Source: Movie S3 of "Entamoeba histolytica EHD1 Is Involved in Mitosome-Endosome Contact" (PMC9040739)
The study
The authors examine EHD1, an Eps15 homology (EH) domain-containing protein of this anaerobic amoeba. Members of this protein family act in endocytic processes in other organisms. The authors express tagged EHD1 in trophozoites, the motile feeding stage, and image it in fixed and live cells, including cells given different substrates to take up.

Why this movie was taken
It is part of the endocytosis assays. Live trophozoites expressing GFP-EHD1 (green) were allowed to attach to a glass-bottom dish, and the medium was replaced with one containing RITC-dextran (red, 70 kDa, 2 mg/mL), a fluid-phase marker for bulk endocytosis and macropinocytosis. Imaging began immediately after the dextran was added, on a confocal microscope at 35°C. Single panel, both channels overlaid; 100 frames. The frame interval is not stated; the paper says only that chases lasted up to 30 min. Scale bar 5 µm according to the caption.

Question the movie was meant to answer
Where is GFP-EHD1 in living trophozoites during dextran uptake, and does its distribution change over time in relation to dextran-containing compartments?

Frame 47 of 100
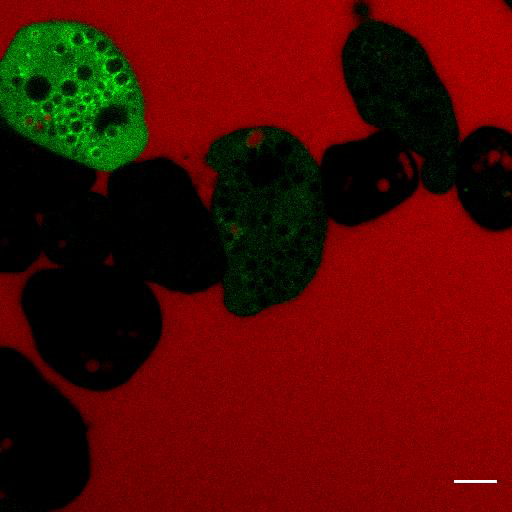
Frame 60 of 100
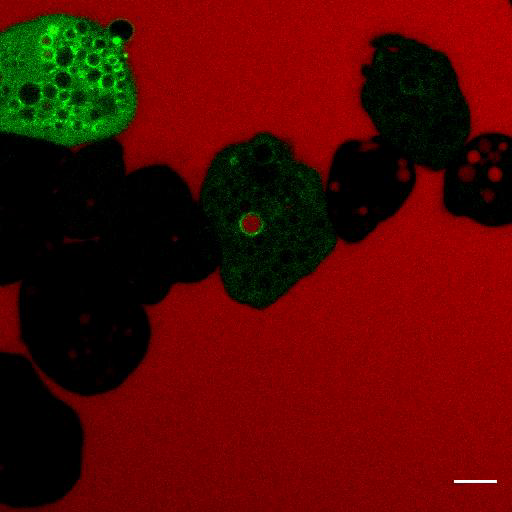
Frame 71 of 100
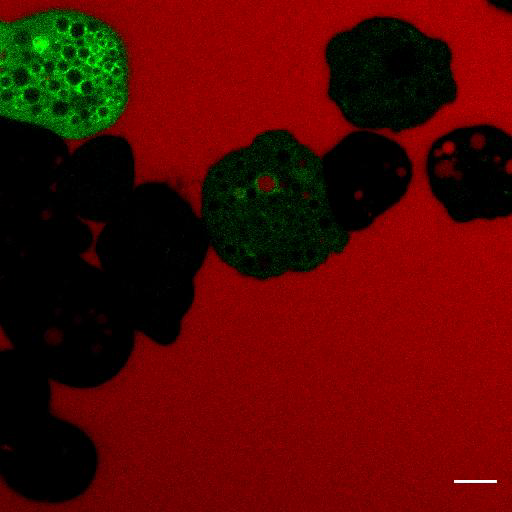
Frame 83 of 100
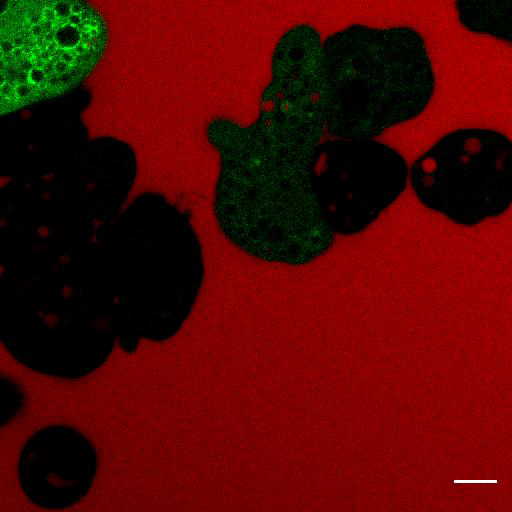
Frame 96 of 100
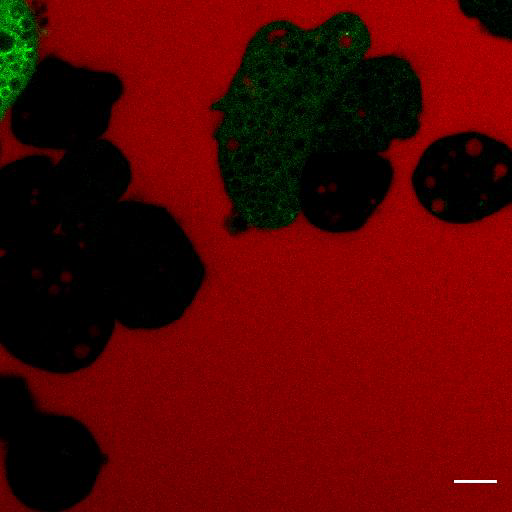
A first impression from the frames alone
EHD1 forms a one-sided lump on a coated macropinosome, with a small coated satellite vesicle nearby. Seen: the ring is thickened on one side at about 63-68. A separate GFP patch lies nearby from about 66-68 and resolves into a small ring with dextran by 73-74, touched by dextran spots at 77. Inference: the asymmetric domain could be a budding or recycling exit, a docking site, or a contact with another organelle such as a mitosome, which diffraction-limited dextran imaging could not reveal. The frames do not show the satellite leaving the large compartment, and the lump and satellite may be on different sides.

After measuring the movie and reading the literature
One-sided EHD1 lump on a swallowed fluid droplet
In one living amoeba, the membrane protein EHD1 coats a freshly swallowed fluid droplet and then forms a lasting lump on one side, near a second small droplet; a separate coated vesicle sits on another side and is never seen leaving the lump, and what the lump does cannot be decided.

Entamoeba drinks by macropinocytosis, and EHD1, a membrane-shaping ATPase, coats some of the compartments that form. Does one coated macropinosome grow a one-sided EHD1 lump, and does a small coated vesicle nearby come from it?

The lump is real, on 1 of 3 coated compartments measured in the dimmer cell. It stands out at frame 63 and lasts to 76, turning slowly from 55 to 15 degrees. Its strongest sector is 1.5-2.4 times the ring median; an even ring in the same cell gives 1.1-1.3. It is thicker than the rest, 6.5 against 4.6 px. Two cautions: the same ring is already uneven at 58-62 (1.3-1.9), and part of the contrast arises because coat fades elsewhere.

Its meaning cannot be decided here. Dextran is in excess at the lump in 14 of 14 frames, and a dim dextran vesicle lies in the adjoining wedge from frame 67, which suggests enrichment where two endosomes meet. But the direct test is mixed: of 3 clear dextran neighbours in this cell, two have no coat enrichment facing them (0.70 at frame 58; 0.67-0.89 at 77-79), and in the third the peak sits 20-40 degrees to one side, with only 1.1-1.4 at the neighbour itself in frames 68-70. In S4 an uncoated endosome touches a coated one without a lump. So closeness is not sufficient. I give endosome contact 45%, and a budding exit or bulge 30%, since dextran is in the lump before the neighbour is resolved; no neck or release is seen. Mitosome contact is untested.

The satellite is real, but nothing shows it is the lump's offspring. It is a blur from frames 63-64, 120-140 degrees round from the lump, sharpens, holds dextran from frame 69 and stays at 23-28 px. Independent origin is inference from one plane.

One macropinosome in S4 is also brightest on the side of a coated satellite (ratio 1.9-3.4). S2 shows accents by eye; S5 was only skimmed.

The paper largely has this: it reports polarized GFP-EHD1 where two endosomes touch, citing Movie S2, and Fig. 8B's dextran panel matches frame 63 of this movie, lump included, without comment. Figs 6, 7, S1 and S2 do not show the dextran experiment. JIP4 subdomains on human macropinosomes are the nearest outside parallel. What remains new is small: the time course of one lump in one plane, and contacts without lumps, which caution against reading polarization as contact alone.

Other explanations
1) Budding or recycling exit, or a bulge of the lumen (about 30%). For: dextran is in excess at the lump at 63-66 before a neighbour is resolved; the peak is off the neighbour; EHDs elsewhere act in fission. Against: no neck or detachment seen.
2) Oblique cut or focus change as sole cause (about 15%). For: lumen area changes, the satellite sharpens, the ring is already uneven at 61-62. Against: the lump persists through shrinking and regrowth of the lumen (136 to 230 px), and dextran is locally in excess.
3) Contact with a mitosome or other unlabelled organelle (about 10%). For: the paper's fixed-cell and immuno-EM data. Not testable here: no marker.
Separate question, satellite pinched off the macropinosome: not excluded out of plane; unsupported, since it is present from 63 on another side at steady distance.

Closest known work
Nearest: PMC9040739 (opened, source): same protein, polarized GFP-EHD1 at endosome-endosome contacts. Left as new: only the time course of one lump in the dextran movie, its dextran excess and offset neighbour, and contacts without a lump.
PMC8325962 (opened at passages): JIP4 in one-sided subdomains of early macropinosomes, human cells; there tubules emerge, here none seen.
PMC7511005 (opened at passages): mammalian EHD1 recruited to sorting endosomes for fission; no macropinosome lump in passages read.
PMC13282721 (opened at passages; EHD review): cites the source paper; no macropinosome lump in passages read.
PMC10309190 (opened at passages): PIKfyve recruited to Dictyostelium macropinosomes; different protein.
PMC11560011 (opened; no match for the terms tried): Entamoeba macropinocytosis, RacM.
PMC13143211 (not opened, abstract only): macropinosome-phagosome fusion, Dictyostelium.

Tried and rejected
Contact as a sufficient cause: came out against in a check (frames 58, 77-79) and in S4; probability lowered from 65% to 45%. First tracking clipped the lumen; redone. Frames 58-62 as an even control: only partly usable. In a check weak red maxima near the small ring (mostly below 25) are near noise, and frame 25 was mis-fitted (radius 4), so that ring is not counted as a contact test. Lump ending at 68: rejected, lasts to 76. Satellite as product of the lump: unsupported. Channel bleed as the whole red signal at the satellite: rejected. An earlier draft said Figs S1 and S2 concern only ETMP1; opened, both also contain HA-EHD1 data. The bright cell's touching pair at frames 54-57 was seen but not measured. Not runnable here: volumes, mitosome or retromer markers, ATPase-defective EHD1.

